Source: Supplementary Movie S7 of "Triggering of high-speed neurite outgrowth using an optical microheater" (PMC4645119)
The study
The authors focus a 1,455-nm infrared laser, which water absorbs strongly, near cultured rat hippocampal neurons to warm them locally under the microscope, and test how neurites respond and what calcium and the cytoskeleton have to do with it.

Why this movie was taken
It is the weak-heating condition (9 mW), to be compared with a stronger one (18 mW). Neurons from 18–19-day rat embryos, normally cultured 12–24 h, are seen in a single bright-field view with no fluorescent marker; uneven background was subtracted. The starting temperature is 36 °C. Heating lasts 60 s; the printed clock runs from -60 s to 121 s, about 1 s per frame, and 0 s is presumably laser onset. Yellow circles are isotherms, marking where the temperature rise is 2, 3 and 4 °C, highest nearest the heat source; they are absent from the first and last frames. Scale bar 20 µm.

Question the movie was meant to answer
Do neurites change before, during or after weak local heating, and does any change depend on distance from the heat source, between cells or within one cell?

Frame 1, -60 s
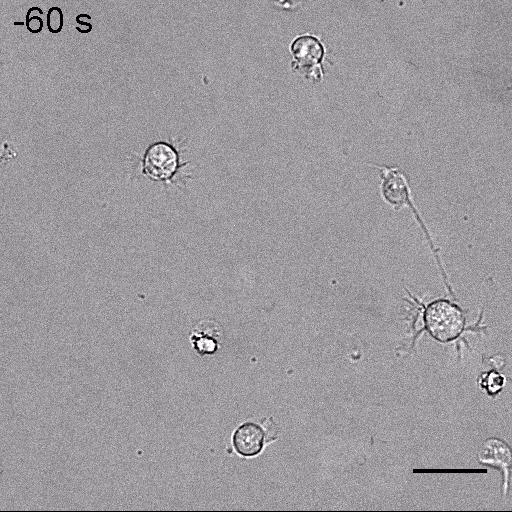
These are embryonic rat hippocampal neurons in their first day or so of culture, rebuilding processes lost when the tissue was dissociated. In such young neurons, actin filaments fill the filopodia and lamellipodia and turn over in seconds to minutes, while microtubules invade and stabilise the shafts that become neurites. Myosin pulls against this growth, and calcium tunes the balance. Local warming could speed polymerisation, motors or ion flux, so the experiment asks whether a rise of only a few degrees tips neurites toward extension or retraction, and whether the effect fades with distance.

At 60 s before the presumed laser onset, the cells sit at 36 °C with no imposed gradient, and they are at mixed stages. Several somata, roughly 10 µm across, are still round and bear only fine spikes, probably filopodia. The largest neuron carries several short, branched processes on opposite sides, suggesting early neurite formation before an axon is specified. Its neighbour has a thin process nearly 30 µm long that reaches this soma, perhaps a nascent axon, though contact cannot be confirmed. Two small, highly refractile, irregular bodies are probably dying cells, and so poor reporters. One frame cannot show motility; the coming minute supplies that baseline.

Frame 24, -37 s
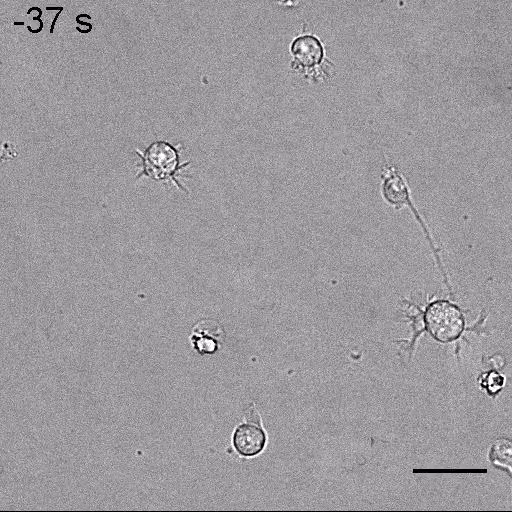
Before any heating, these neurons are already remodelling their edges within seconds, with little net growth, so motility alone cannot later be credited to the laser. The largest neuron shortens its long upper-left spike, repositions tips on the lower-left branches and raises fine spikes along the top of its soma, while the soma stays put. The round cells likewise exchange spikes around their rims. This pace fits filopodial actin assembling at tips and being drawn back by retrograde flow and myosin; actin is not imaged here.

The lowest round neuron swings its sheet-like protrusion from its upper-right side to its top over about 15 s. It may be sweeping laterally or rotating on weak adhesions. The neuron at the lower-right edge shifts steadily outward by roughly 3 µm, perhaps through traction or loose attachment. By contrast, the bipolar neuron's long process holds its course and length, as a microtubule-supported shaft probably would, while the fine filament at its opposite end reorients.

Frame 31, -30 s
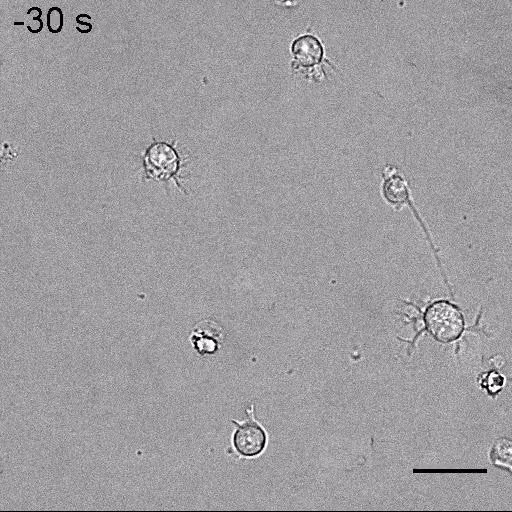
Half a minute before presumed onset, at 36 °C, the neurons keep reshaping their protrusions without consistent outgrowth or collapse. The lowest round neuron changes most: over about 7 s its broad sheet gives way to a fork-tipped process at the top and a separate, roughly 4 µm spike at the upper left, which becomes distinct around -32 s. Probably the thin membrane between actin-rich ribs withdraws while the bundled ribs persist. This favours local edge remodelling over rotation of the whole cell, though a small rotation remains possible.

The upper-left round neuron loses its prominent left spike and several right-hand ones become faint, while its lower-right spike persists; some fading could be spikes tilting out of focus. The topmost neuron sends a fine spike outward. The largest neuron mainly re-angles its right-hand branch and side-branch tips, and the bipolar neuron's long process holds. Neighbours at one temperature thus behave differently, so a heating effect must exceed this cell-to-cell variation.

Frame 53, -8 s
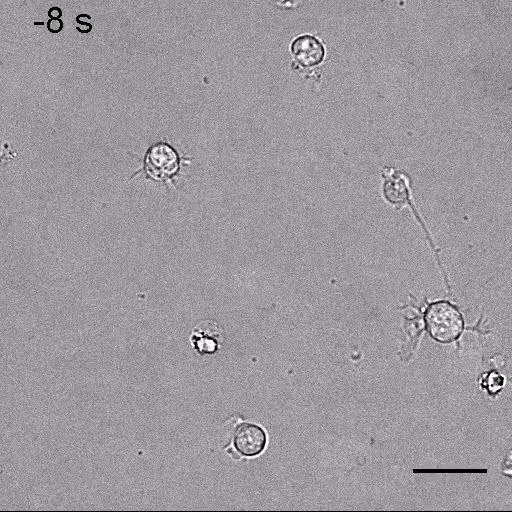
The neurons keep trading protrusions while still unheated, and by 8 s before presumed onset neither general growth nor retreat has set in. The lowest round neuron merges its forked top spikes into one pointed sheet by about -26 s, then lowers it from -15 s into a fringe along its left side. The protrusion has now travelled from upper right through top to left, which weakens my earlier preference for purely local remodelling: a lateral wave of actin assembly or slow cell rotation fits as well.

The largest neuron broadens its lower-left branch into a faint, veil-like end, probably lamellipodial membrane spreading between actin ribs. The upper-left round neuron shortens its lower-right spike while extending another, about 4 µm long, at lower left. The topmost neuron loses its long fine spike after -15 s. The bipolar neuron's long process persists, so spontaneous turnover mainly affects thin edges, making spike loss alone weak evidence of a heat response.

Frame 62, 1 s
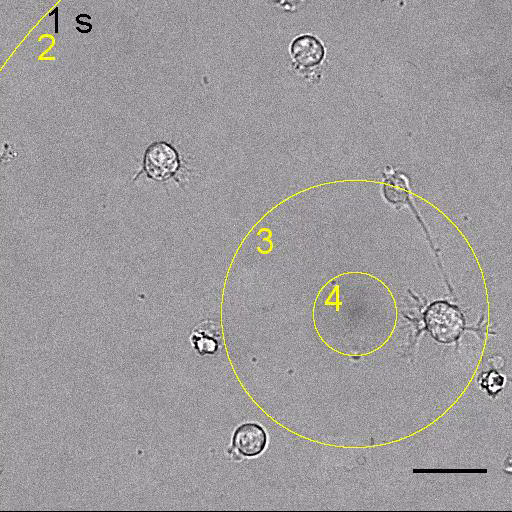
Heating has just begun: the gradient is present at 1 s, but no neuron has visibly extended or withdrawn neurites in response. The largest neuron now spans nearly a whole degree of it, with left-hand tips just outside the 4 °C line and right-hand tips near 3 °C, allowing a comparison within one cell. The other round neurons lie between the 2 and 3 °C lines, the lowest just outside 3 °C. Warming should settle in well under a second, whereas actin-driven shape change usually takes longer.

The sharpest change precedes heating. The lowest round neuron raises its upper-left sheet into a curved ridge by -6 s, folds it against the soma and loses it by about 0 s, keeping a lower-left fringe. This looks like a membrane ruffle driven by actin flow, and weakens the cell-rotation idea. The largest neuron's lower-left veil thins, but heat-induced defocus could contribute. The bipolar neuron keeps its long process.

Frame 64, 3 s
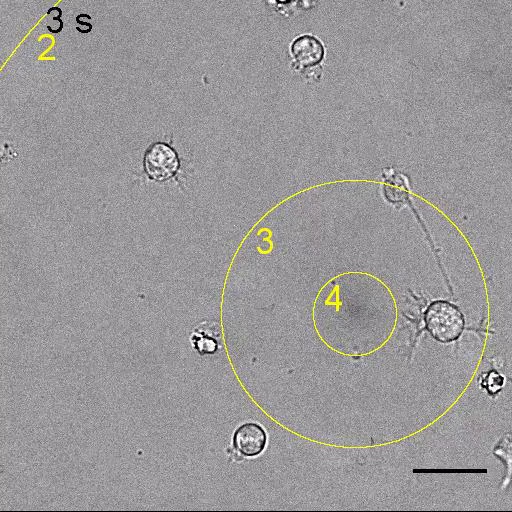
Two to three seconds into heating, the neurons show no coordinated growth or retreat, even in the warmest cell in view. The largest neuron keeps its soma and main processes in place. Its lower-left branch, on the hotter side, sharpens into a straight thread, while its right-hand side branch and underside spike become fainter. With no clear net gain, filopodia re-angling or shifting in focus could explain both. The bipolar neuron's long process holds.

The upper-left round neuron loses sight of its 4 µm lower-left spike within about 1 s. Filopodia usually retract far more slowly, so it probably swung out of focus.

The neuron at the lower-right edge moves back into view by roughly 3 µm in 2 s, baring a spiky flank. That outpaces typical actin-driven protrusion, and it reverses the outward drift this cell kept up through the unheated minute. The irregular body at the upper edge also moves inward over the same 2 s. Attached somata stay put, ruling out stage drift. Medium flowing toward the warm spot, probably by convection, would explain two loose bodies turning inward as heating starts, though recoil of a weakly held cell remains possible.

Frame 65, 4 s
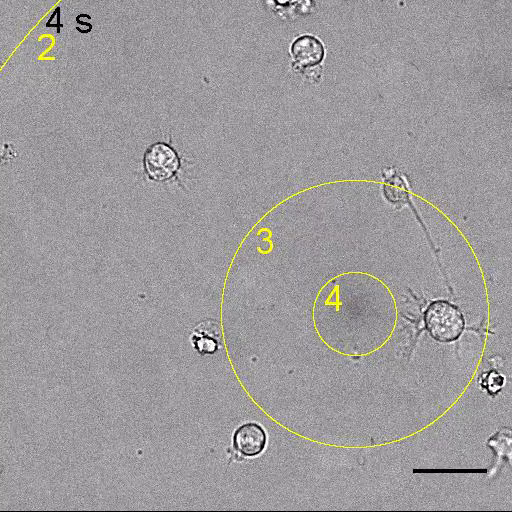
One second further into heating, the attached neurons still show no net growth or withdrawal. The largest neuron keeps its soma and main processes in place, while its lower-left branch spreads again from a single thread into a veil-like end and its underside spike remains faintly visible. The sharpening at 3 s was therefore fleeting, not an early heat response; membrane between actin ribs was probably moving in and out of focus. The lowest round neuron shows a fine spike at its lower-left fringe, within its earlier range of activity.

The neuron at the lower-right edge shifts inward by roughly another 3 µm, carrying its forked flank with it, so the whole cell is being moved, not crawling. The irregular body at the top edge also comes further into view. Both move roughly toward the heat source, continuing the reversal that began with heating, so inflow driven by convection is the likelier cause. Firmly attached somata stay put, as expected if only loose bodies are carried, but two such bodies are still thin evidence.

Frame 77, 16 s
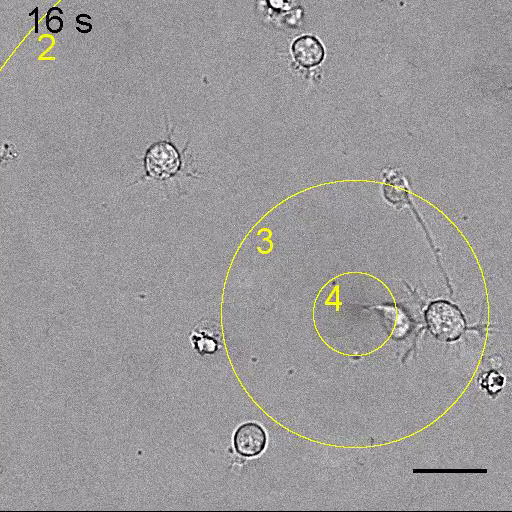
The neuron from the lower-right edge is loose and is being carried inward, tail first. It travels roughly 40 µm in 12 s, at a fairly steady 3–4 µm/s, far faster than neuronal crawling. It passes across the largest neuron's left-hand branches without sticking, probably just above them, and its process now points over the 4 °C line toward the heat source. Flow toward the hot spot, probably convective, is the best explanation, although unrelated drift remains possible. Its tail's apparent reach is therefore transport, not growth.

The attached neurons keep their places. Before the loose cell arrives, the largest neuron's middle left-hand spikes straighten and gain only about 2 µm toward the heat by 7–10 s, too little to separate from their restlessness before heating; after about 11 s the passing cell obscures them. Its lower-left branch narrows from a veil to a short fork. The upper-left round neuron shows a longer spike on top, by about 5 µm, and more spikes around its rim. Filopodial extension or a change of focus could explain this. The bipolar neuron's process holds.

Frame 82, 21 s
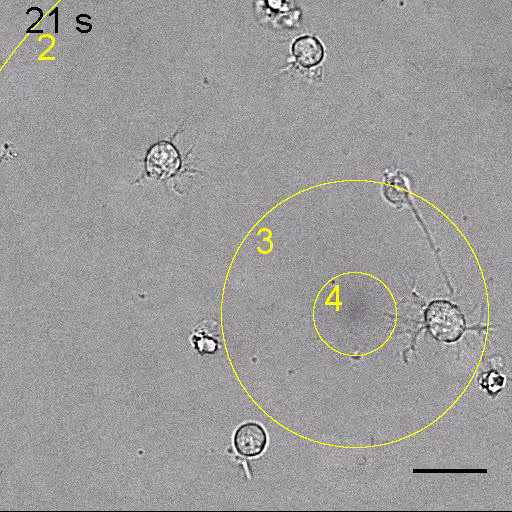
The loose neuron is drawn to the heat source and then lifted off the culture plane, which makes convection the strongest explanation for its transport. Its body enters the 4 °C zone at 17 s, blurs into a bright spot near the centre at 18 s, spreads into a faint halo at 19 s and is gone by 20 s. Warmed, less dense medium probably rises there and draws in cooler medium along the bottom.

With that cell gone, the largest neuron's hotter-side branches reappear, neither cut back nor collapsed. One fine thread now crosses the 4 °C line and ends about 3 µm inside it, some 5 µm nearer the heat than this cell's tips at onset. Filopodial extension could do this in 20 s, but the loose cell has just passed along the same path, so dragging or alignment by flow could too. The lowest round neuron gathers its lower-left fringe into a straight spike, about 6 µm long, within some 4 s. It points away from the heat source, so inward flow alone does not explain it; filopodial extension or a swing into focus could. The upper-left round neuron re-angles its top spike and shows others on its right and underside. The bipolar neuron's process holds.

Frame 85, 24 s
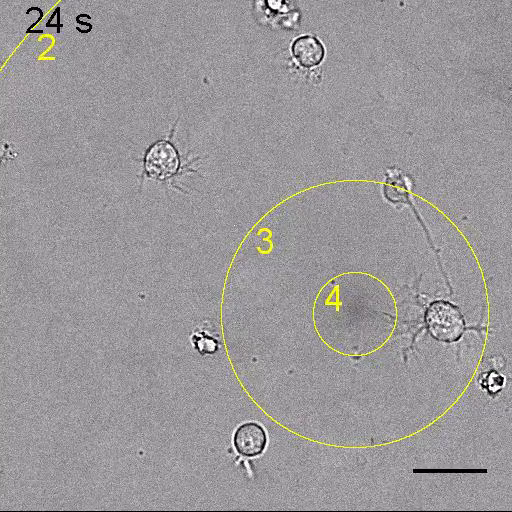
Three seconds on, the neurons are still rearranging filopodia without a uniform response, and the clearest activity is in a cooler cell. The upper-left round neuron, between the 2 and 3 °C lines, swings its top spike toward upright and its lower-left spike downward in successive steps, while its hooked lower-right spike straightens. Its spikes now cover about one and a half times the most they covered before heating, so this cell is extending or newly exposing filopodia and not only re-angling them. Its soma and internal granules keep their arrangement, so the spikes are probably pivoting at their bases on shifting cortical actin rather than turning with the cell. The top spike points away from the heat source, which inward convection would not explain.

The largest neuron, nearest the heat, darkens the fine thread just inside the 4 °C line without moving its tip further, so better focus or thickening is likelier than extension over these 3 s. It also replaces its bright upper-left tip with finer spikes. The lowest round neuron keeps its straight spike and shows a shorter one beside it, making a fork, while the topmost neuron stays quiet. The bipolar neuron's process holds. So far the burst of spikes differs between cells but does not rise with warming.

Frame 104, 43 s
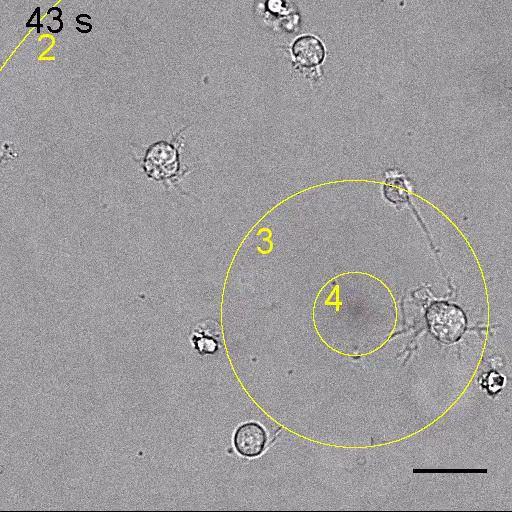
The largest neuron builds a stronger process toward the heat while taking others down, so gains and losses coexist on its warm side. From about 39 s one branch thickens and reaches the 4 °C line, where before heating there was only a sparse twig, and a dark continuation begins to show along the outside of that line. Actin assembly, and perhaps cytoplasm filling the shaft, would fit; heat may contribute, but one branch cannot show that. The threads inside the line disappear after about 30 s. An upper-left process straightens to roughly 9 µm by about 30–34 s, then by 40 s bends back into a loop against the soma, probably by local contraction.

The lowest round neuron moves its protrusion from below, along its lower right rim, to a fine spike now pointing toward the heat. This continues the circuit it began before heating, so attraction is unlikely. Its internal granules barely turn, favouring a travelling zone of cortical actin activity. The upper-left neuron's extra spikes fall back to their earlier range by about 35 s, making that burst transient. The bipolar neuron keeps its long process, but by about 41 s its tip divides into two short limbs beside its neighbour's soma, probably its growth cone splaying, and a small ruffle or bleb swells on its soma's shoulder.

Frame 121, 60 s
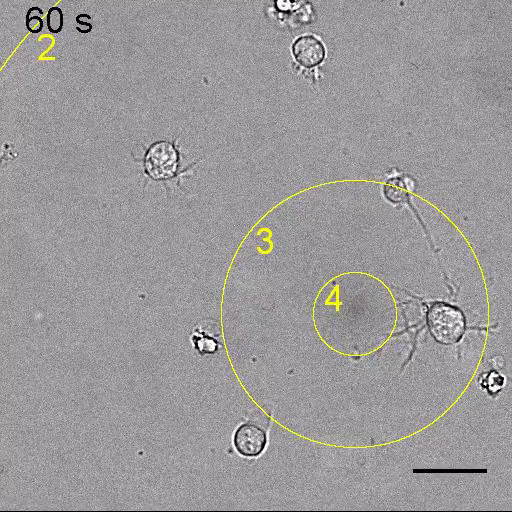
By the end of the 60 s heating period, the largest neuron has lengthened a process on its warm side and retracted none of its main ones. The thick branch at the 4 °C line holds, and its continuation now darkens along the outer edge of that line, so it probably reaches several micrometres further; the line hides its exact length. Its lower-left branch straightens and gains about 2–3 µm. Its right-hand branch, near 3 °C and facing away, is also about 2 µm longer than its best before heating, so some gain occurs on both sides of the cell. Faster actin assembly would fit, though actin is not imaged.

The upper-left loop spreads into a loose fan at 46 s, gives way to fine spikes by about 49–52 s, and by 57–60 s a straight thread, roughly 9 µm long, points toward the 4 °C line. That matches the length before the loop formed, so this part is folding and restraightening.

The lowest round neuron swings its spike past the heat source's direction to nearly upright, completing roughly one circuit in about 100–110 s, which again argues against attraction. The cooler upper-left neuron shortens its top spike and keeps a lower-right fork. The bipolar neuron keeps its forked tip, and the protrusion on its soma stands out by 2–3 µm at about 51 s.

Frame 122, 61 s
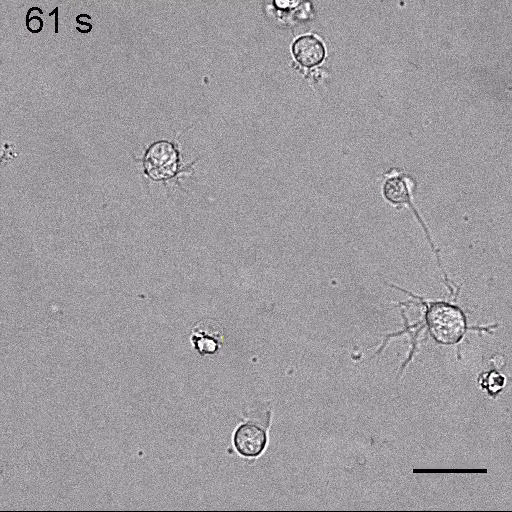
The gradient has just gone, and the neurons probably return to 36 °C in well under a second, yet no neurite recoils or collapses. The largest neuron now shows its 4 °C-line branch bending into a distal stretch of about 7–8 µm that runs close to where that line was drawn. Growth of that size in 1 s is implausible, so the line and perhaps heat-induced defocus hid it. No such stretch was there before heating, when fine processes were just as sharp, so this branch extended during heating, by roughly 8 µm beyond the earlier twigs in that direction.

The bipolar neuron's process is now traceable almost without a break to the forked limbs beside its neighbour, better seen rather than newly grown; contact remains uncertain. The lowest round neuron reveals a thin veil beside its upright spike, suggesting a membrane sheet with an actin-rich rib and supporting travelling cortical protrusion. The cooler upper-left neuron keeps most of its spikes, some fainter.

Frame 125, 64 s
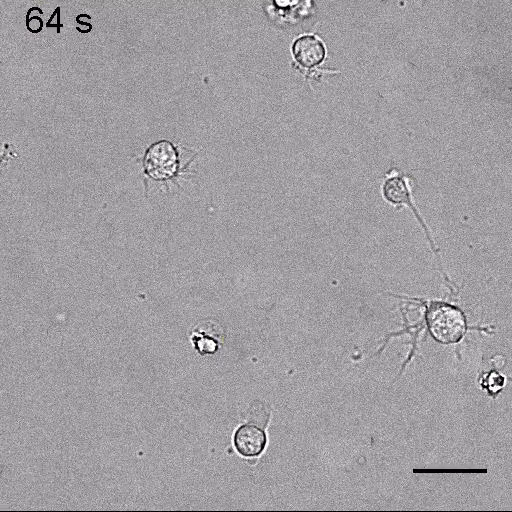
In the first seconds after heating, at presumably 36 °C again, the neurons keep remodelling without collapse or a clear burst of extension. The largest neuron swings the end of its upper-left branch down by about 3 µm in steady steps while largely keeping its reach. Bending near the base, perhaps by myosin, or weak attachment of the tip fits better than growth, and losing heat has not made the branch retract.

The lowest round neuron turns its upright spike and adjoining veil into a rounded dome about 6 µm tall. Its emergence from a rib-edged veil favours a lamellipodial sheet spreading and curling at its margin, though a pressure-driven bleb is possible.

The topmost neuron reveals a roughly 7 µm sideways spike within about 2 s, probably swinging into focus. The cooler upper-left neuron fans out its right-hand spikes and shows another at lower left. Activity in these cooler cells argues against a distance-graded aftereffect so far.

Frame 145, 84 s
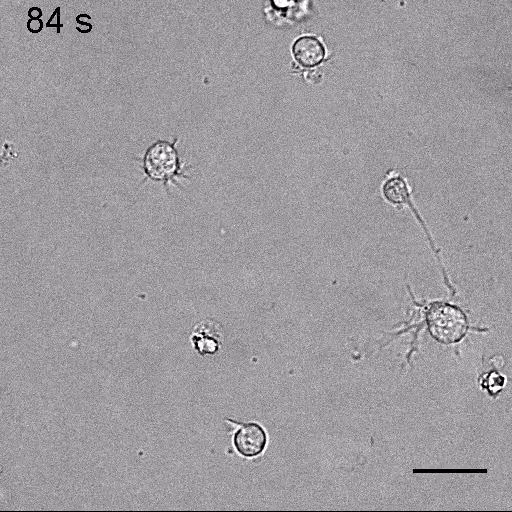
About 20 s after heating, the largest neuron draws in part of its warm side but keeps its longest process toward the former heat source. It swings its upper-left branch upright stepwise while shortening it from about 12 to 7 µm, and loses the loop beside the soma, probably because actin disassembly and retrograde flow outpace assembly there. By contrast, the branch that lay along the 4 °C line still reaches as far, its distal part now paler and divided into fine threads. The lower branch frays at its tip with little loss of length, and its right-hand branch mostly keeps its length. Withdrawal of heat therefore causes no general retreat, and the cooler upper-left neuron also shortens its right-hand spikes, so the local loss need not come from cooling.

The bipolar neuron's process stays about 27 µm long, but its distal stretch becomes continuous and darker, and its forked tip narrows to a hook, which fits its own growth cone closing up; cytoplasm filling the tip or better focus could explain the contrast. The bulge on its soma has flattened.

The lowest round neuron folds its dome into a ridge, then a spike moving leftward, beginning a second circuit in the same direction. That favours a folding actin sheet over a bleb, and a rhythm independent of heating.

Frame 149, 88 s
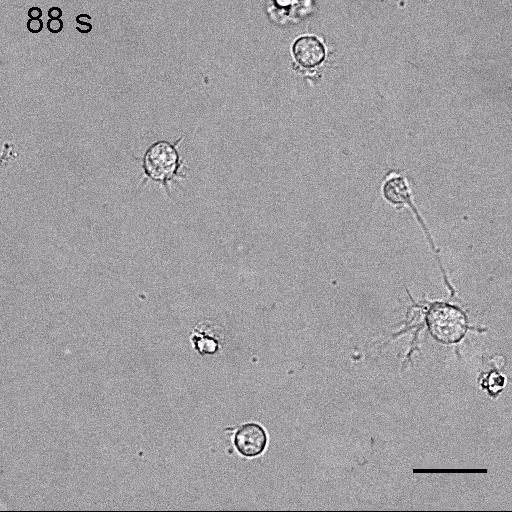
The lowest round neuron takes down its moving protrusion, in much the way it did just before heating. Its spike swings from upper left to horizontal over about 2 s, then fades from its base by 87 s, leaving a stub of about 2 µm at 88 s. The fading probably reflects a ruffle folding onto the soma as actin flows rearward, though tilting out of focus could add to it. A similar fold vanished at about 0 s, so this cycle seems to recur every 90 s or so with or without heat, although two passes are a small sample.

The largest neuron does not continue the withdrawal seen by 84 s: its upper-left branch holds at roughly 7 µm, and its underside spike looks slightly longer. That retreat therefore looks like a brief episode, not a progressive response to losing heat. The cooler upper-left neuron extends its top spike by 1–2 µm, while the topmost neuron's rounded lower protrusion becomes a ragged fringe. The bipolar neuron's process and hooked tip hold.

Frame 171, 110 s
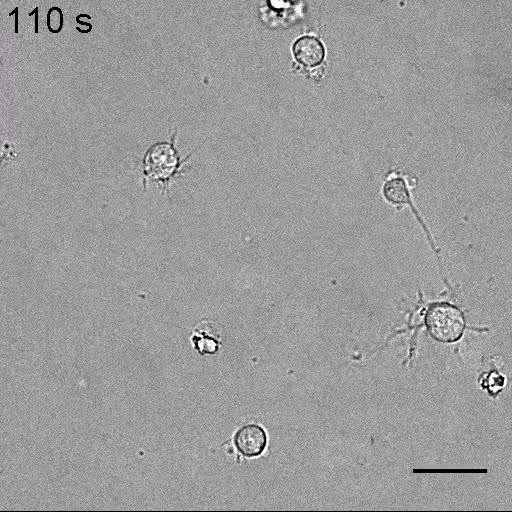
Fifty seconds after heating, the largest neuron still keeps its long hotter-side branch, so cooling has not triggered general retraction. Its distal thread remains traceable close to the former 4 °C line, while the lower fork and right-hand branch hold. By contrast, its upper-left branch folds by 92 s and then stands nearly upright at about 5 µm, probably through local actin turnover and myosin-driven bending.

The lowest round neuron keeps a stub, lengthens it to roughly 4 µm by 103–106 s and tips it toward lower left by 110 s, with a second spike below. A similar lower-left spike formed about 20 s after the first fold vanished, strengthening the case for a cortical rhythm independent of heat.

The bipolar neuron's process keeps its length, but its distal part fades gradually and the hook becomes indistinct, so the earlier darkening was reversible; defocus or tip thinning could explain this. A small rounded protrusion, ruffle or bleb, swells again on its soma from about 95 s, on the same shoulder as during heating, so it does not need heat. The cooler upper-left neuron again swings its top spike upright, as it did during heating.

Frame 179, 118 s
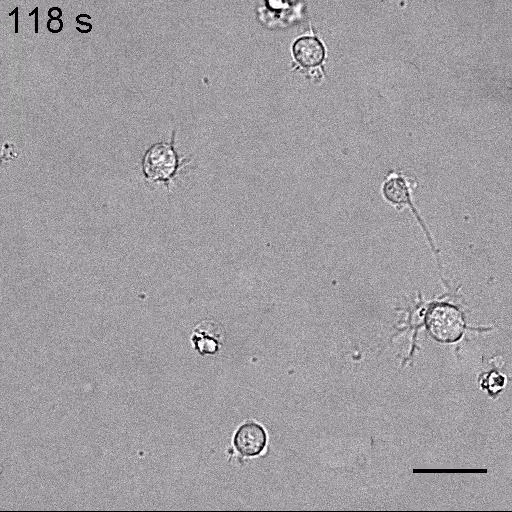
The largest neuron keeps a fading trace of its hotter-side branch nearly a minute after heating. The thick part near the soma holds, while the distal thread near the former 4 °C line pales into faint, beaded segments by 118 s without a clear recoil of its tip. Thinning of the process or lifting out of focus would both fit; complete retraction would not, because the trace still runs toward the dark speck beyond it. That speck has stayed in place since before heating and is debris, not part of the cell. The lower fork and right-hand branch hold, so the gain made during heating is weakening slowly and not collapsing with the return to 36 °C.

The cooler upper-left neuron also loses its lower-left spike and several lower ones, while the lowest round neuron reduces its leftward spike to a stub. The topmost neuron shows a new upper spike. The bipolar neuron's process persists, but the rounded protrusion on its soma shrinks, consistent with a transient ruffle or bleb.

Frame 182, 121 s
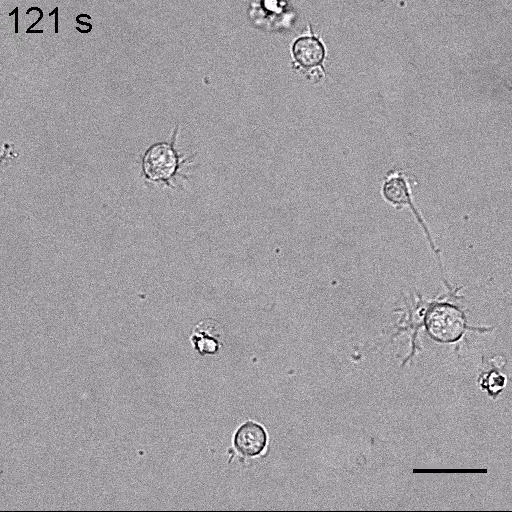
The neurons end the movie at 36 °C still remodelling their thin edges. The bipolar neuron's distal process becomes continuous again over about 3 s and ends in a small fork beside its neighbour, so its earlier fading was not retraction. Renewed thickening of the tip is possible, but a return to focus is likelier, because fine processes sharpen in other cells too. The largest neuron's distal thread still shows as a faint trace running toward the dark speck, so about a minute at 36 °C has thinned or defocused it without removing it.

The cooler upper-left neuron lengthens its top spike by about 2 µm and fans out others below, probably by filopodial actin assembly. The lowest round neuron turns its stub into a short, forked spike, while the bipolar neuron's somatic protrusion dwindles to a dot.

Overall, the clearest change under weak heating is one branch of the largest neuron that extended by roughly 8 µm on the side facing the heat and outlasted it. Other cells changed only transiently and not in order of their warmth, so a distance-graded response between cells is not shown.

